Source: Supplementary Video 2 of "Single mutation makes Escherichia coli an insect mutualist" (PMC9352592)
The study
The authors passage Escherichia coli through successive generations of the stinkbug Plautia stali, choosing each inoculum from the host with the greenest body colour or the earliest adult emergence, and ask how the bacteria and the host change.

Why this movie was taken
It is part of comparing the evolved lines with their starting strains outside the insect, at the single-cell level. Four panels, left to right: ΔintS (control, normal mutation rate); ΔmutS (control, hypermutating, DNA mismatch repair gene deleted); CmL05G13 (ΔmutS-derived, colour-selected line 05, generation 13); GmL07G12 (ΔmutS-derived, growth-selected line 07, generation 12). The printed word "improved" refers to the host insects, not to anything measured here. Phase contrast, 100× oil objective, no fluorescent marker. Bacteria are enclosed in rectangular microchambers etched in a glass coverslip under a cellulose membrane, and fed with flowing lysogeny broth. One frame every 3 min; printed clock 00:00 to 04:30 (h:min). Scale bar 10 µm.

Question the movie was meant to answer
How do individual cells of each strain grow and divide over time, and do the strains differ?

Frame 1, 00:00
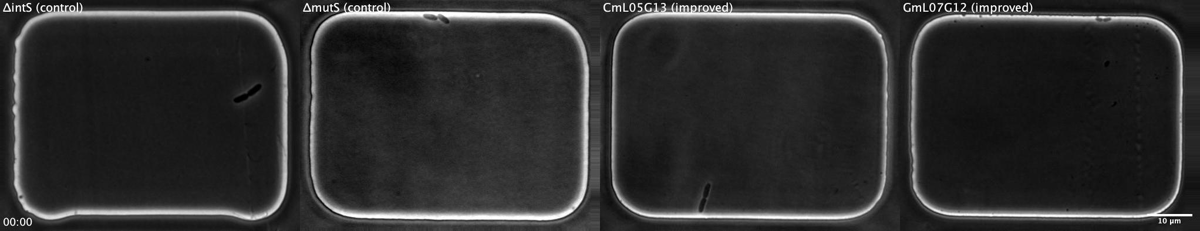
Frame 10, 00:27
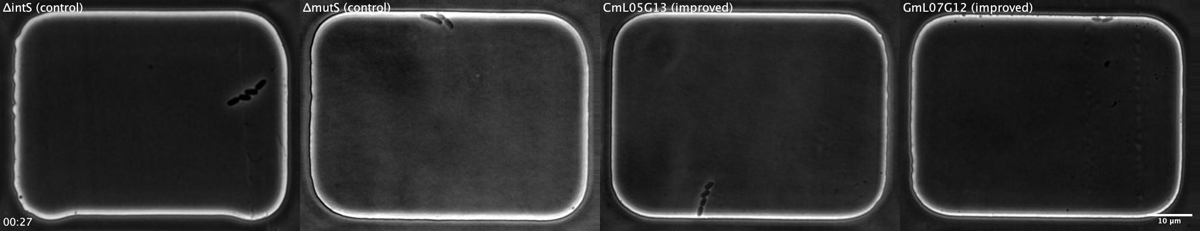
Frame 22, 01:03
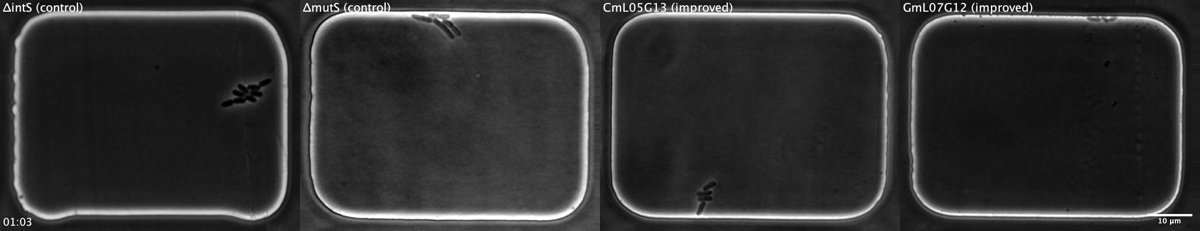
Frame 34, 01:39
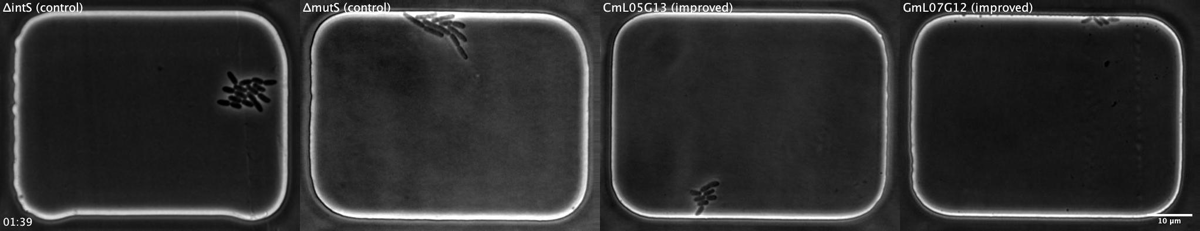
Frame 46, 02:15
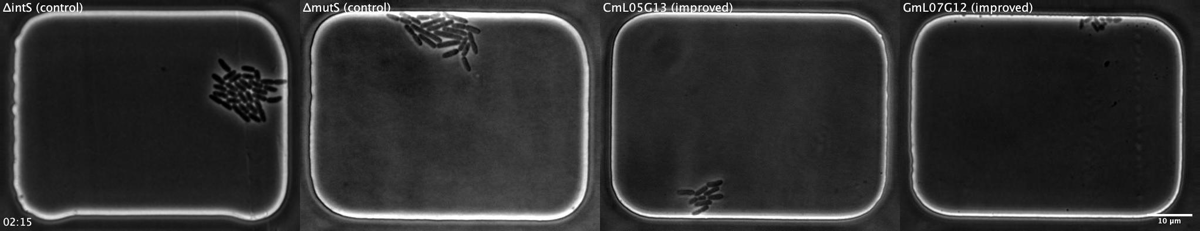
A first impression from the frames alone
Two lines selected for different host traits both grow slowly outside the host, while their mutator parent does not. At the end both controls nearly fill their chambers while CmL05G13 and GmL07G12 remain small clusters with ample open space and broth. ΔmutS matches ΔintS, so loss of mismatch repair alone does not explain the slowness. A convergent, growth-reducing change would suggest that slow or restrained growth comes with a better symbiont, but mutational load in a mutator lineage is the competing explanation (inference). One family per strain and unequal founders limit this.

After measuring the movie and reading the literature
Insect-helping E. coli lines grow slower outside host
In one filmed family each, two E. coli lines selected separately for helping a stinkbug both took about 55 to 66 minutes to double in broth against about 33 to 40 minutes for their mutator parent and the control, a result the source paper itself reports, plots and names as the point of this movie.

What went against the finding or is missing comes first. Each strain is one family. Flow measured in Video 4 did not separate the strains. The two evolved lines rank differently here and in batch culture. No test here can assign the cause.

The observation still holds: 2 of 2 evolved families grew more slowly than 2 of 2 control families. By eye the doubling times are about 35 min for ΔintS, 40 min for ΔmutS, 55 min for CmL05G13 and 66 min for GmL07G12. Segmentation gives 32-38, about 33, 53-60 and 56-98 min; the last figure is inflated because cells at the bright wall are missed. Two founders are visible in all four panels, so the worry about unequal founders can be dropped. ΔmutS also starts at the wall and grows fast.

It is not a discovery. The movie's title in the paper is 'Slow growth of the evolutionary E. coli lines GmL07 and CmL05 at the single-cell level', and Fig. 4a plots it in three cultures per strain, with ΔmutS like ΔintS.

The interpretation is partly right. The change is convergent at the level of a pathway: CmL05 lost cyaA and GmL07 altered crp, two parts of cAMP-Crp control of carbon use. The authors put these changes into a clean background, the experiment the first reader proposed, and report somewhat slower growth. Their figure suggests less: ΔcyaA follows the control until about 5-6 h, and the crp mutant lies between control and CmL05. Both nevertheless raise adult emergence to a level comparable to the evolved lines, though not bacterial density in the insect. I infer that other mutations contribute to the slowness, most clearly in CmL05, and that strong slowing is not needed for the host benefit. Evolved lines are more numerous in the insect than ΔintS. A later paper ascribes the cyaA benefit to suppression of tnaA, and another already suggests a trade-off for the slow growth.

Load alone is not excluded. Two passaged mutator lines that did not improve keep large colonies, but I found no growth curve for them.

One GmL07 cell swells into a sphere and disappears between frames 69 and 70, leaving debris. The paper plots round, L-form-like cells in all four strains, controls included, so one event says nothing specific about this line.

Verdict: observation confirmed and already in the source paper; what remains unstated is how the slowness divides between the pathway mutation and the others.

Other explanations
1) CCR disruption alone (about 0.15): for, the same pathway hit in 2 of 2 improved lines studied and small colonies in clean mutants; against, ΔcyaA early growth close to ΔintS.
2) Mutational load alone, unrelated to symbiosis (about 0.15): for, mutator lines with many variants; against, the authors call clean CCR mutants somewhat slower, and the 2 non-improved mutator lines shown, GmL02 and GmL04, keep large red colonies at G11 and G13. Colony size is not growth rate, and I found no growth curve for them.
3) Founder number, wall position or an unlucky family (under 0.03): two visible founders in 4 of 4 panels, ΔmutS also at the wall, batch curves agree.
4) Death rather than slow division: 1 burst in GmL07; none noticed in 10 sampled CmL05 frames. May contribute in GmL07; cannot explain CmL05.
5) Slow growth itself selected as good for the host (about 0.05): for, both improved lines are slow, and a later paper suggests a trade-off; against, evolved lines reach higher titres in the insect (Fig. 4h) and clean mutants help with milder slowing.

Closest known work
PMC9352592 (source; opened): same strains, observation and movie; what is added here is only approximate doubling times. PMC13343899 (2026; passages opened): CmL05G13 and ΔcyaA colonies are smaller 'due to attenuated growth rates, which are probably ascribed to an evolutionary trade-off', so the trade-off reading is in print; in the passage read it does not separate load. PMC12977542 (2026; 12,000 characters read): ascribes the cyaA benefit to tnaA suppression; ΔmetJ also raises emergence; bacterial growth not seen in the part read, and keyword searches returned nothing even for words it must contain, so that absence is uninformative. PMC11389372 (passage only): host range; no bacterial growth found. PMC12426135 and PMC3583449 (openings only): cyaA/crp in stress arrest; mutation accumulation without mismatch repair.

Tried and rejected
Background-subtracted area and first object count: failed on drift, crowding and wall glow. A check for ΔmutS and GmL07: wall fragments. Optical flow in Video 4: recovered a synthetic 4% stretch but did not separate strains; this is a result against repetition there, in a different device with channels picked for shape. Unequal founders, wall start and repeated frames: checked and rejected. Slowness as driver of host benefit: not favoured.

